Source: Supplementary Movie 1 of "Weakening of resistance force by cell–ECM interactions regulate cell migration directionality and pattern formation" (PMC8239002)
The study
The authors use microfabrication, optical tweezers and mathematical models to study how the matrix around normal human bronchial epithelial (NHBE) cells relates to their migration and pattern formation.

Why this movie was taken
To watch cells near the edge of a fibronectin coating. A PDMS membrane with a hole was soaked in bovine fibronectin and placed on a dish, printing a fibronectin area; cells were seeded through the hole, in the middle of that area, and the membrane was removed. This movie goes with the low-density culture. Imaging is phase contrast in one panel, with no fluorescent marker. The red dashed line labelled 'Border line of Fibronectin pattern' in the first frame was placed from fibronectin staining; the coated area is on the side where the cells were seeded. The line is not drawn in the last frame. The printed clock runs from 0:00 to 56:00, read as hours:minutes. The methods give 5 min between images. No scale bar is visible in the first or last frame.

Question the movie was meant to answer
How do the cells move over time in relation to the border of the fibronectin area?

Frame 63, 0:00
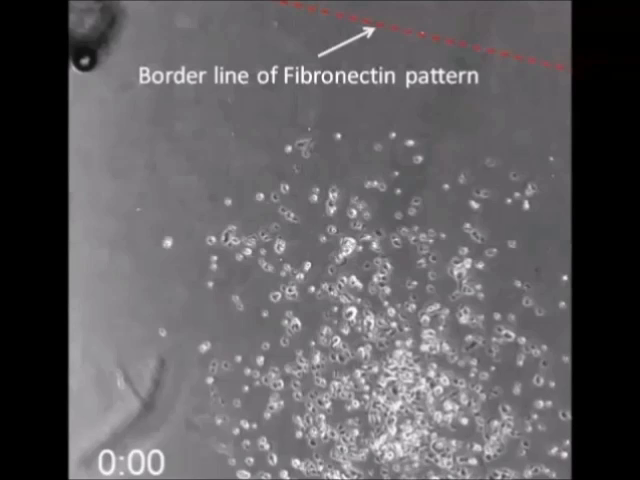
Normal human bronchial epithelial cells, the cells that line and repair the airway, have been seeded inside a printed patch of fibronectin. In other work, such cells grip fibronectin through integrins, chiefly α5β1 and αv types; the bound integrins link to actin, support lamellipodia through Rac, and give the traction needed to crawl. Epithelial cells also join through E-cadherin, lay down their own matrix such as laminin-332, and tend to move into free space. The experiment asks whether the end of the coating stops, turns or merely slows them: bare dish offers less integrin ligand, unless serum proteins or the cells' own secretions supply it.

At clock 0:00 the cells are at an early stage of attachment. Many are small, round and ringed by the bright phase halo of thick, poorly spread bodies, while some are already elongated or darker and flatter, so adhesion has probably begun. They are crowded where the seeding was densest and thin outward into singles and small clusters, with no continuous sheet. A wide cell-free strip of coated surface separates the foremost cells from the border, so none is yet testing it. Any early advance will therefore reflect spreading and migration on fibronectin itself.

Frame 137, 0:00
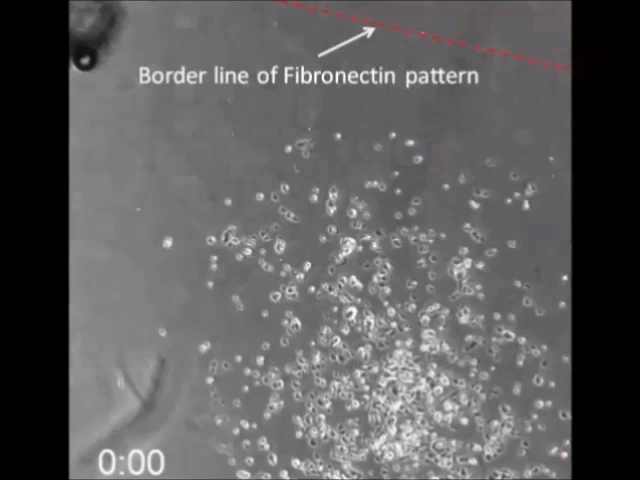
No biological time has passed: the clock still reads 0:00, and every bronchial cell keeps the same position, outline and halo, so the movie is holding its opening image to show the border. Even slow epithelial cells usually ruffle, bleb or shift slightly between images taken 5 min apart, so such complete stillness reflects the held image and says nothing about whether the cells are motile or firmly attached. The starting condition therefore stands as described, with the mixed round and flattened cells still well short of the fibronectin border. Spreading, migration and any response to the border can be judged only once the clock advances.

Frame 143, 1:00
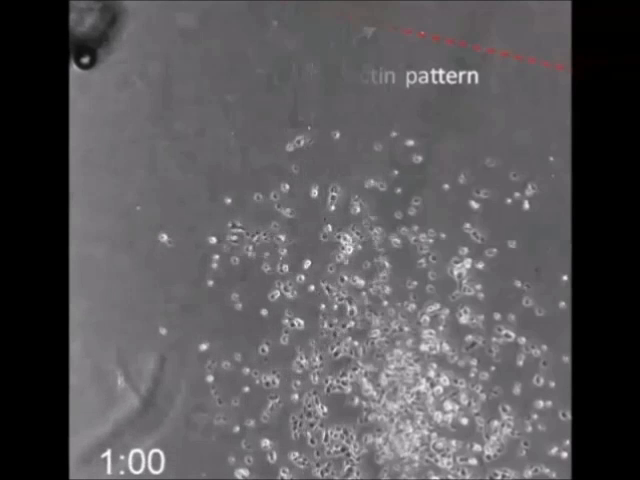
The bronchial cells are beginning to change shape and make short, local moves on the fibronectin. On the side farther from the remaining dashed line, several bright-haloed clusters now appear as separate, darker-centred or elongated cells, consistent with bodies flattening as integrin adhesions form and actin pushes the margins outward. A slight focus change could also weaken the halos. A lone outlying cell has shifted by less than about a cell width, and in the foremost group a round cell now sits against its elongated neighbour, perhaps making contact.

These moves share no clear direction, and the front has not advanced: the strip of coated surface before the border is still empty. The held opening image is being replaced progressively across the field, so the apparent stillness of cells on the other side is not evidence of immobility, and the blurred, crowded centre cannot yet be read as a fusing sheet.

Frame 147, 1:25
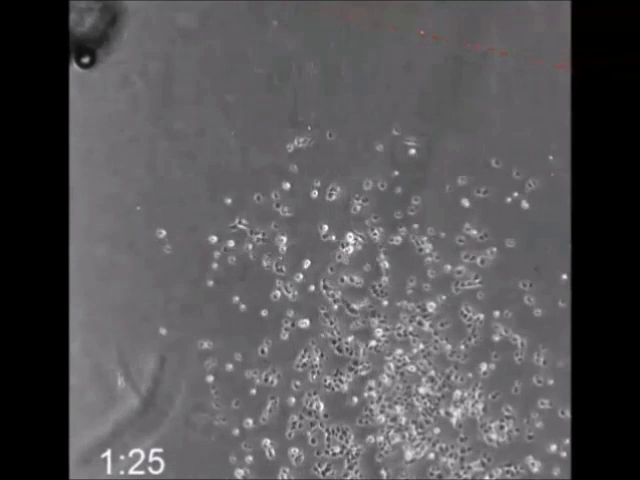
The bronchial cells in the crowded seeding zone are settling and spreading on the fibronectin. What was a bright, blurred mass now resolves into many separate dark bodies with thin, pale rims, arranged in small clusters and short chains with open surface between them. Weaker halos fit thinner cells, probably as new integrin adhesions anchor actin-driven spreading. Close neighbours may be starting cadherin contacts, but seeding density alone could set this grouping, and there is still no continuous sheet.

Spreading is uneven: some cells stay round and bright, including the lone outlier, which has drifted slightly while the gap to its fainter neighbour has widened. Such short moves, in no common direction, look like local exploration. The front has not advanced, so the coated strip before the border remains empty. Because the held opening image is still clearing here, part of the apparent change in the centre accumulated before 1:00, and its speed cannot be judged.

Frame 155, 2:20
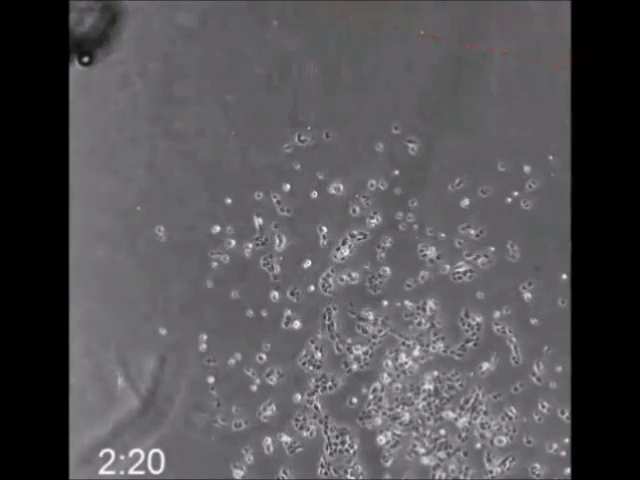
The bronchial cells are now gathering into cohesive groups. In under an hour, scattered neighbours have drawn into compact islands and files of dark, flattened cells, with clearer bare surface between them. This strengthens the earlier suggestion of cell–cell contact: seeding density alone would not pull separate cells together. Probably, crawling cells meet by chance, E-cadherin holds them, and actomyosin contraction tightens the group.

The contacts are still being remodelled. Beside the dense centre, two short files joined into one long chain by about 1:50, which then parted by 2:20, its upper piece rounding into a separate cluster. Contraction at both ends may have broken a weak junction, though cells could simply have crawled apart. The lone outlier and its neighbour, earlier separating, now sit almost together.

Some cells remain round and bright, so attachment is still uneven. The movement is mostly local and inward to clusters; the foremost cells have barely shifted, leaving the border untested.

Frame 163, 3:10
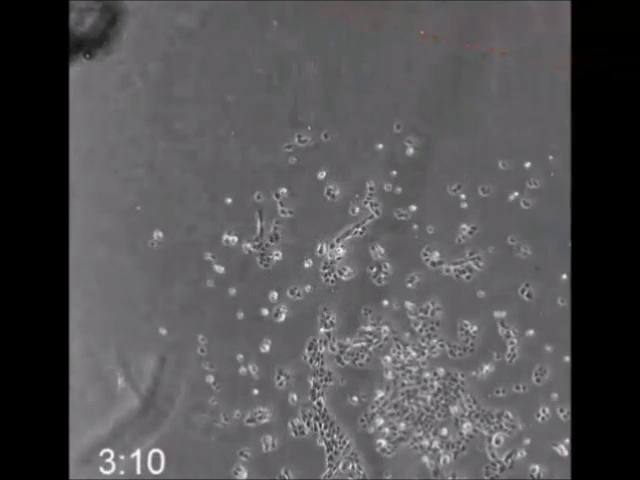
The bronchial islands are linking into a network. Beside the dense centre, islands separated by narrow gaps at 2:20 join end to end by about 3:00, forming one continuous cord whose cells lie mostly lengthwise. Nearer the front, a short file picks up the next cells out and straightens into a slanting bridge; another thin bridge joins two clusters on the far side. Straight bridges and elongated cells suggest tension, probably actomyosin pull passed through cadherin junctions, although cells crawling along one another could also align them.

The gap left by the parted chain has widened as each piece draws into its own group, which fits contraction. In the centre, the bright mass has become a more even field of packed, flattened cells, approaching a sheet, with a few still round.

The foremost cells barely move, so cohesion is outpacing outward migration and the border remains untested.

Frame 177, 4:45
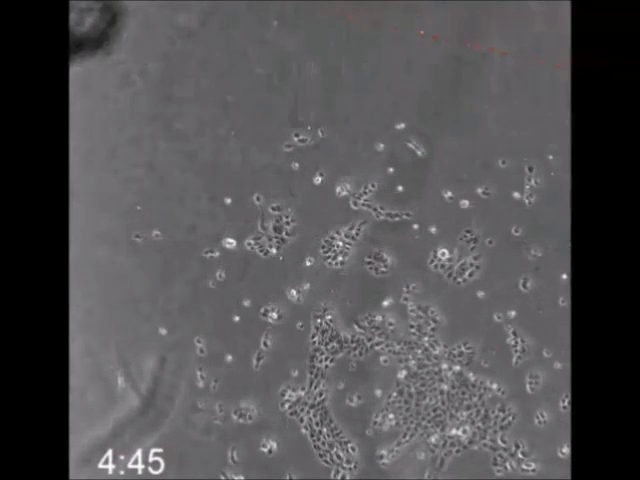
The bronchial network is being remodelled by tension: strong links thicken while weak ones give way. The cord and the dense centre are now joined by a continuous arch, as the islands between them merge by about 4:20, and the bare space inside has a smooth, concave edge. Such an edge suggests shared contractile tension, probably actomyosin acting through cadherin junctions, although crawling along neighbours could also smooth it.

The slanting bridge near the front lasts until about 4:20, while its outer end sends a file sideways; by 4:45 it has parted. The inner piece gathers into a tapered island and the outer piece remains a bent file, so pulling from both ends may have overcome the junction. Other short files draw into rounded islands.

The centre is now a flatter cobblestone sheet with fewer round cells, fitting continued spreading. Among the foremost cells, one rounds into a bright sphere by about 4:05 and lengthens into a doublet by 4:45, the sequence of a cell entering and completing division. The lone outlying pair has separated again, so some contacts stay transient. Its neighbours at the front barely advance, leaving the border untested.

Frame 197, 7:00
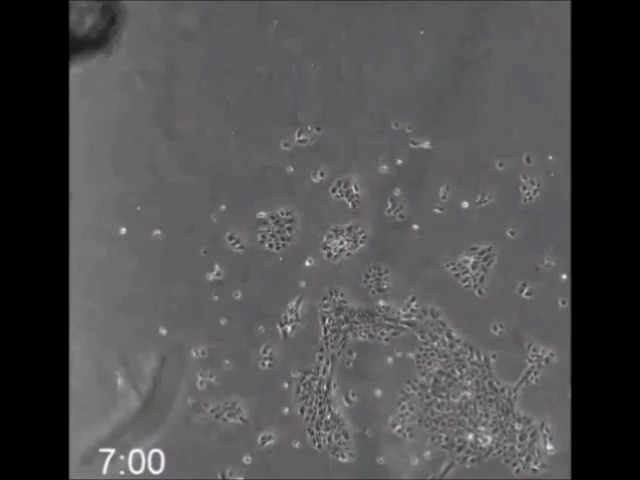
The bronchial groups are rounding up and shortening under their own cohesion, while the strands still held at both ends stretch. The bent file near the front breaks by 5:40 and its pieces gather into separate clusters; the tapered island loses its point, and the neighbouring cluster absorbs its trailing file into a rounded colony. Such rounding suggests strong cadherin adhesion and edge actomyosin tension outcompeting the cells' grip on fibronectin. One island instead becomes three-cornered by 7:00, probably as cells at its tips crawl outward.

The arch stays intact: its crossbeam straightens, with very elongated cells where it meets the sheet, and the cord's upper part narrows as its lower end draws up into a blunt mass. The sheet takes in its bumps, smoothing its outer edge, and by 7:00 a thin new bridge links it to a nearby island.

The foremost doublet of 4:45 resolves into two cells by about 5:10, which flatten side by side, so division adds cells at the front. Both lone outliers look bright, and one becomes a brilliant sphere from about 6:45, through weakened adhesion or before division. The foremost cells turn but do not advance toward the border, whose line is no longer drawn.

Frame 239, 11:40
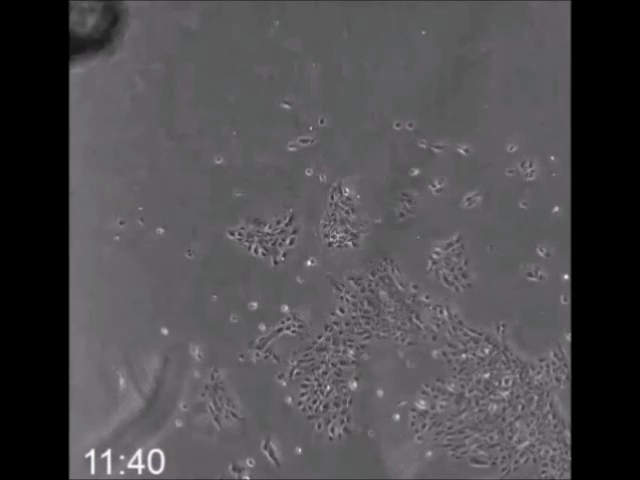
The bronchial groups have shifted from tightening to spreading and fusing. The arch takes in the small island ahead of it by about 8:30, and its corner then fans out toward the front as a broad lobe. Two islands nearer the front merge by about 10:05 into one tapered colony, while another reaches toward a small neighbour and joins it, becoming three-cornered. Pointed ends suggest Rac-driven crawling at a few edge cells, with cadherin junctions pulling followers along.

The crossbeam broadens and loses its highly stretched cells, and the cord's lower end fans into looser cells, so integrin grip now seems to offset contraction there. Tension probably persists along the sheet's concave outer edge, where elongated cells align as the bridge widens and its notch fills.

The outlier that had rounded to a sphere divides: it forms a doublet by 7:25 and two separating, flattening cells by 7:50, so its rounding was mitotic and not a loss of grip. By about 11:00 one foremost cell has moved clearly ahead of its group, the first outward advance; others spread sideways. Even this cell is still about nine cell diameters short of the original border.

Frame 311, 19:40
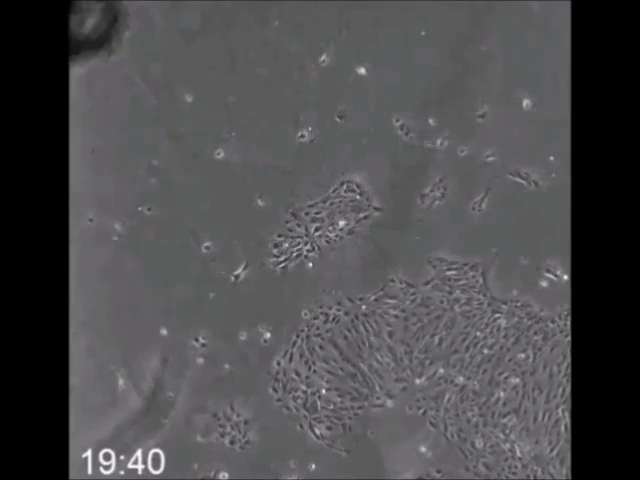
The bronchial groups are consolidating into one sheet whose cells now share a direction. The sheet takes in the island nearer the front by about 14:20; the file beside the cord joins it, briefly encloses a gap, and that gap fills by 15:40. The bay between cord and main sheet fills from its apex, and from about 17:00 the cells there lie long and parallel in a broad fan, with rounder cells along the outer rim. Crowding plus tension through cadherin junctions probably aligns them, although coordinated crawling into the bay would give the same pattern.

The sheet's leading edge gains little net ground, and its narrow protrusions are largely reabsorbed, so cohesion still dominates. Two separate islands touch by about 17:00 and fuse into one elongated colony.

The foremost single cell crawls far outward until about 17:15, then turns partly back as a second cell follows. Carrying the drawn border forward on stationary dish marks puts its turning point about two cell diameters inside the coating. Its body therefore turned before the edge; an unseen protrusion could have met poorer surface, but random reorientation fits equally well.

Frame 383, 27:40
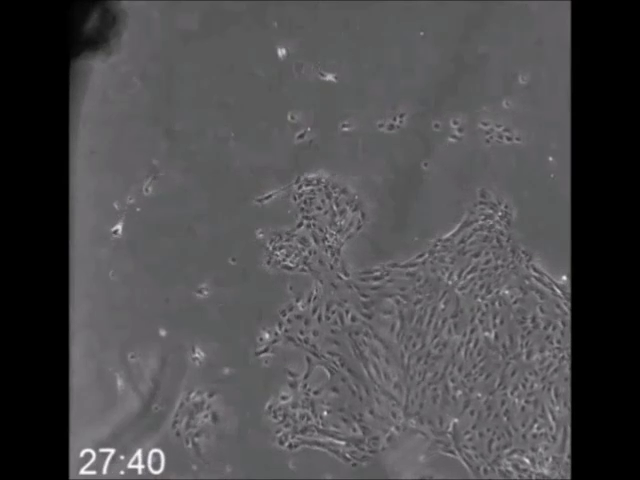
Single bronchial cells now test the coating's edge while the sheet behind gains ground by fusion. The bright cell that had followed the leader crawls outward and by about 21:40 lies within one cell diameter of the original border, judged from stationary dish marks. It then turns and runs back, first nearly alongside the edge and then farther inside. Loss of integrin ligand at its leading edge would produce such a turn, though one cell may turn by chance.

The detached colony bends and pinches at its waist from about 22:20, touches the sheet by 23:40, and by 25:00 is joined through a broad neck. A smaller island is captured at the sheet's forward edge by 26:20, forming a peak with smooth concave flanks that fit actomyosin pull through cadherin junctions.

Behind the rim, small openings appear by 22:20 and widen into a window crossed by spindle-shaped cells; the outer strand parts by about 26:20, leaving an open notch. Its rim cells may be anchored while the elongated fan behind pulls, though cells simply crawling apart could contribute.

A bright cell leaves the colony sideways toward the dish edge after 23:40. Small groups ahead form a loose row, but several cell diameters inside the border, so the edge did not line them up.

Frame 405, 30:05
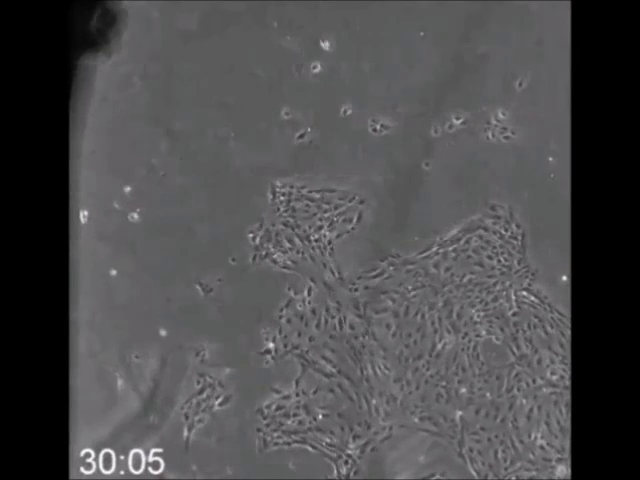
The bronchial sheet is redistributing its cells more than advancing. The two rounded lobes of the joined colony draw together and its long side spike is taken in by about 29:15, leaving a flat-topped block on a concave neck of elongated cells. Shared edge contractility through cadherin junctions probably straightens that margin, with corner cells gripping fibronectin, although crawling cells could also fill the cleft.

The captured peak broadens and its tip draws back slightly. Behind it, the fan's common alignment becomes patchier, and a small rounded clearing appears by 29:40. Local tension could open this, but one very flat cell would look similar.

The fast cell near the dish edge stretches out a long tail until 28:20, then shortens and moves on by 28:45, as if its rear adhesion had released; its progress then slows and turns sideways. Ahead of the sheet, two bright cells converge, then separate again. The loose row tightens into clusters without advancing. It still lies several cell diameters inside the original border, so cohesion explains its tightening better than contact with the coating's edge.

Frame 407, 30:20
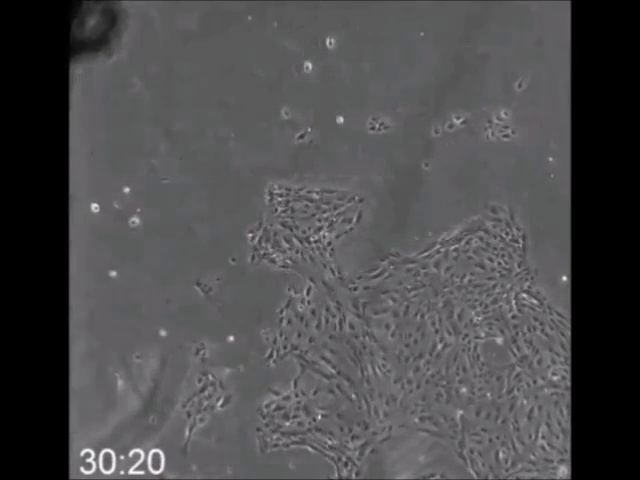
The bronchial sheet keeps its form over these 15 minutes, while several weakly held single cells round up or move. The flat-topped block's outer corner pushes slightly sideways as its upper margin stays straight, and the concave neck, captured peak and rounded clearing persist, so the tension-bearing architecture outlasts this interval.

A bright cell on the sheet's side lobe is no longer there, and a round bright cell now lies several cell widths away in open space. If it is the same cell, that is fast for epithelial crawling, so it probably lost its grip and drifted, although another cell could have settled there. One cell ahead of the block turns from a darker body into a bright sphere, and the far outlier beside the dish-edge shading becomes rounder and shifts inward. Weakened adhesion, approaching division or a disturbance of the medium could explain this rounding; the simultaneous shading change makes the last plausible.

The loose row stays in place, so it gives no new evidence about the border.

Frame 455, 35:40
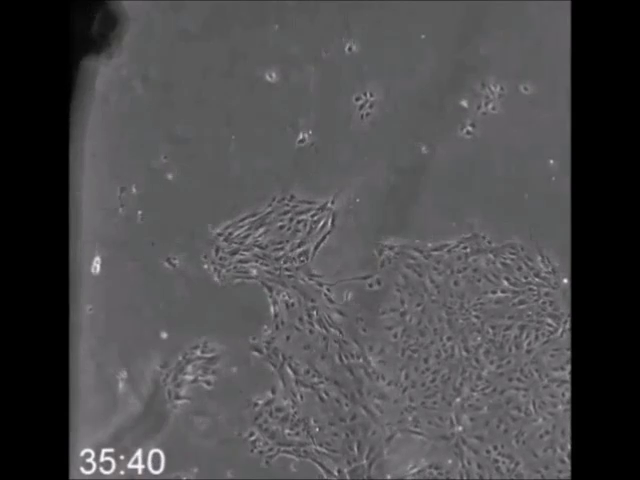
The bronchial sheet is being pulled apart between its advanced block and main body, while the body relaxes into a flatter margin. The block moves sideways and skews into a wedge whose cells become long and parallel. From about 33:55 the join to the main sheet thins, and by 34:45 only a drawn-out strand spans it, with bare surface behind. Block crawling and sheet contractility probably load the cadherin junctions between them, although the groups could simply be diverging.

The captured peak draws back into an almost straight edge and the rounded clearing closes, as the cells behind form a more even cobblestone. This suggests tension is being evened out by cell rearrangement.

The separate side colony migrates and bends into a crescent. Two bright outliers meet by about 31:15 and travel on together, so even loosely held cells may pair.

At the front, one single cell comes within about one cell diameter of the original border by 31:25 and again at 34:05, and lingers just inside without crossing. Two clusters of the loose row move outward by a few cell widths, the nearer stopping about two cell diameters short. The row was therefore not itself the barrier, while the lingering cell fits a loss of grip at the coating's edge, or chance.

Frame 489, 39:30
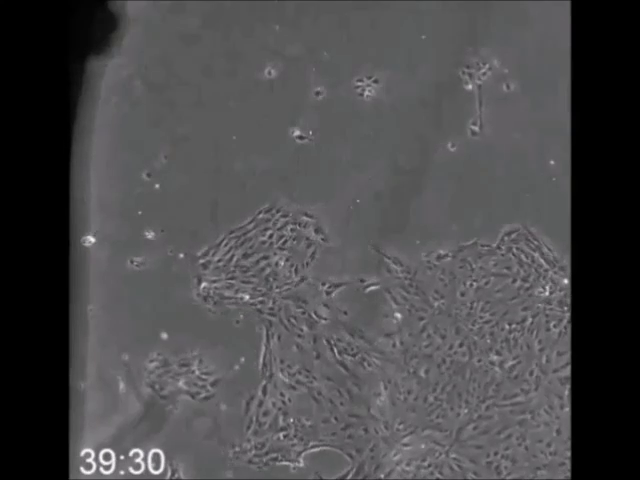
The bronchial sheet keeps releasing tension at weak junctions while stronger margins shorten and round up. The block's pointed corner persists until about 38:10, then draws in, leaving a compact, rounded head. The strand from it to the main sheet thins again and by 39:30 is broken up into separate spindle-shaped cells. The neck's lobed outer flank straightens into a taut file of very elongated cells, and the bay at its base becomes a smooth-rimmed oval opening by about 37:40. Such edges fit actomyosin cables pulling through cadherin junctions, though crawling along the margin could also contribute.

The main sheet's edge, nearly straight before, grows a broad new bulge, so its relaxation was temporary. The side colony fills out from a crescent into an oval.

Ahead, one loose cluster moves outward while its neighbour stays put, drawing a thin tether between them, so adhesion can outlast separation. By 39:30 its leading cells lie within about one cell diameter of the original border, carried forward on stationary dish marks, but none is beyond it. Another cluster becomes a rosette several cell diameters inside. The tethered cluster is now poised to test the edge as a group.

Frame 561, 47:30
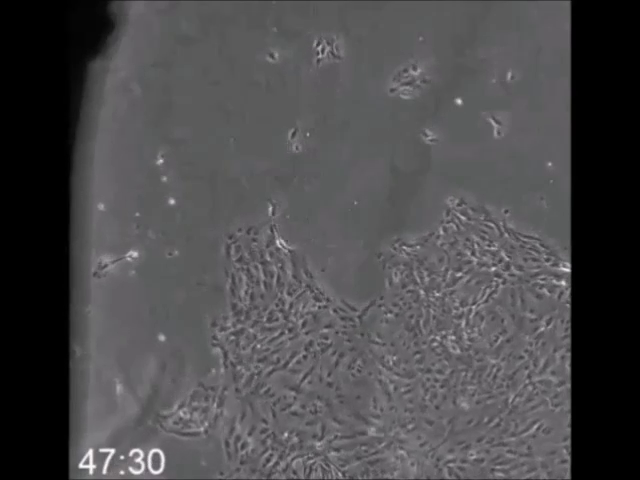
A bronchial cluster now meets the coating's edge while the sheet behind heals its split. From about 40:20 to 43:00 the tethered cluster's outer margin lies on the original border, within the uncertainty of carrying that line forward. It does not pass beyond: its cells slide sideways along the edge, its tether parts by about 42:35, and by 47:30 it has compacted and backed off by about two cell diameters. A single cell also lingers just inside. This fits loss of integrin grip beyond the coating, although contraction could also have drawn the cluster back. The former rosette stretches, regroups and moves outward to within two cell diameters.

The spindle cells left in the gap rejoin by 40:50 as a taut bridge, so the failing link recovered. It arches over a smooth-rimmed hole at 42:10, which then fills from beneath; by 47:30 only a V-shaped notch remains. Crawling into the gap and actomyosin tension along its rim probably act together.

The block draws in its pointed corner by 43:30. Head and neck become one column with lengthwise cells, and a thin spike grows from its tip after 44:50. The main sheet's bulge advances into a peak. The side colony moves back toward the sheet, but the sheet's spreading flank covers more than half of the gap before they touch by 47:30.

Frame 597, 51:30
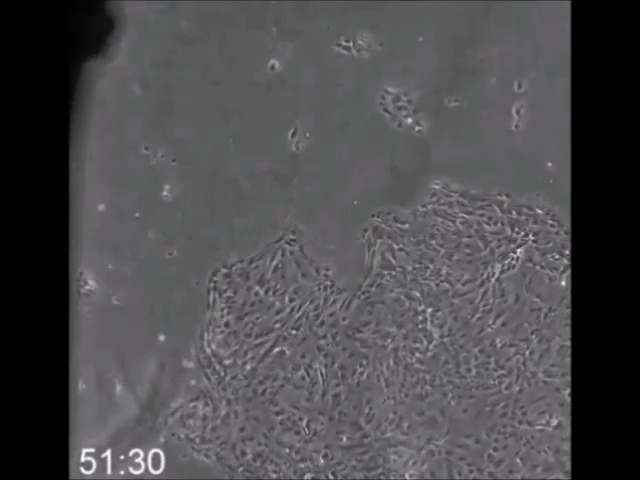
The bronchial sheet is evening out its front: the advanced column draws back and broadens while the main body beside it moves forward. The column's spike shortens and is taken in by about 49:30. Its blunt end then becomes a tent-like peak, with elongated cells fanning toward the tip and lining its outer flank. Rim contractility through cadherin junctions probably draws the column in, although cells moving sideways would also broaden it. The main body's peak fills along its sloping flank into a wide shoulder, so its advance is collective, and the notch becomes shallower.

The side colony, touching at 47:30, fuses with the sheet; its outer point is drawn in by 50:50, leaving a rounded lobe. The stretched outlying pair shortens into a compact clump by 49:30, as if one end had released.

Ahead, the larger cluster moves farther back from the border and meets a small neighbour. The outermost cluster comes within about half a cell diameter of the original border and, instead of passing, spreads sideways roughly along it. A second group thus stops outward travel at about the same line, which fits less adhesive surface beyond, though two cases cannot exclude random turning.

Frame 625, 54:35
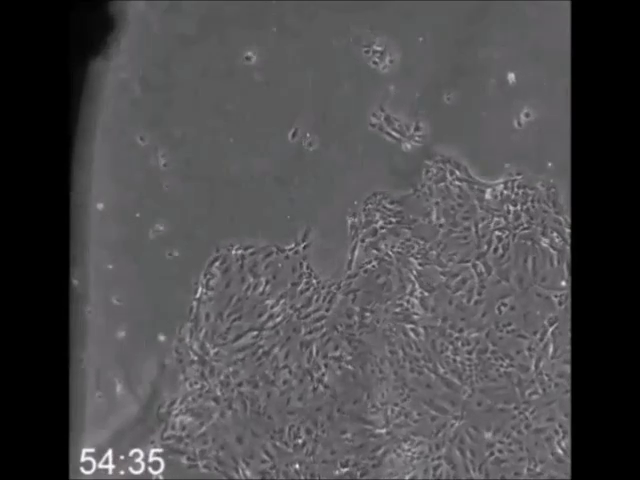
The bronchial sheet is advancing as a collective while its margin is reshaped by tension. The main body's front corner moves outward by a few cell widths, and from about 53:00 the margin beside it bows inward, lined by a taut file of very elongated cells by 53:40. This suggests an actomyosin cable pulling between better-anchored corners, although unequal crawling would also leave a concave edge. Behind it, cells that lay along the margin loosen into a flatter, more spread field, many now pointing toward the front, so spreading probably feeds the advance.

The column's tent-like peak broadens into a flat top with a small spike beside the persistent notch. Its outer flank moves sideways, filling the dip above the fused side colony.

Ahead, the larger cluster stretches and drifts farther back, nearly meeting the advancing corner. The outermost cluster lies stretched along the original border, its margin about on the line at 52:50, then gathers into a rosette and starts to withdraw by 54:35 without having crossed. This repeats the touch, sideways slide and retreat of the earlier cluster, fitting poorer grip beyond the coating, although contraction into a rosette could also pull its edge inward.

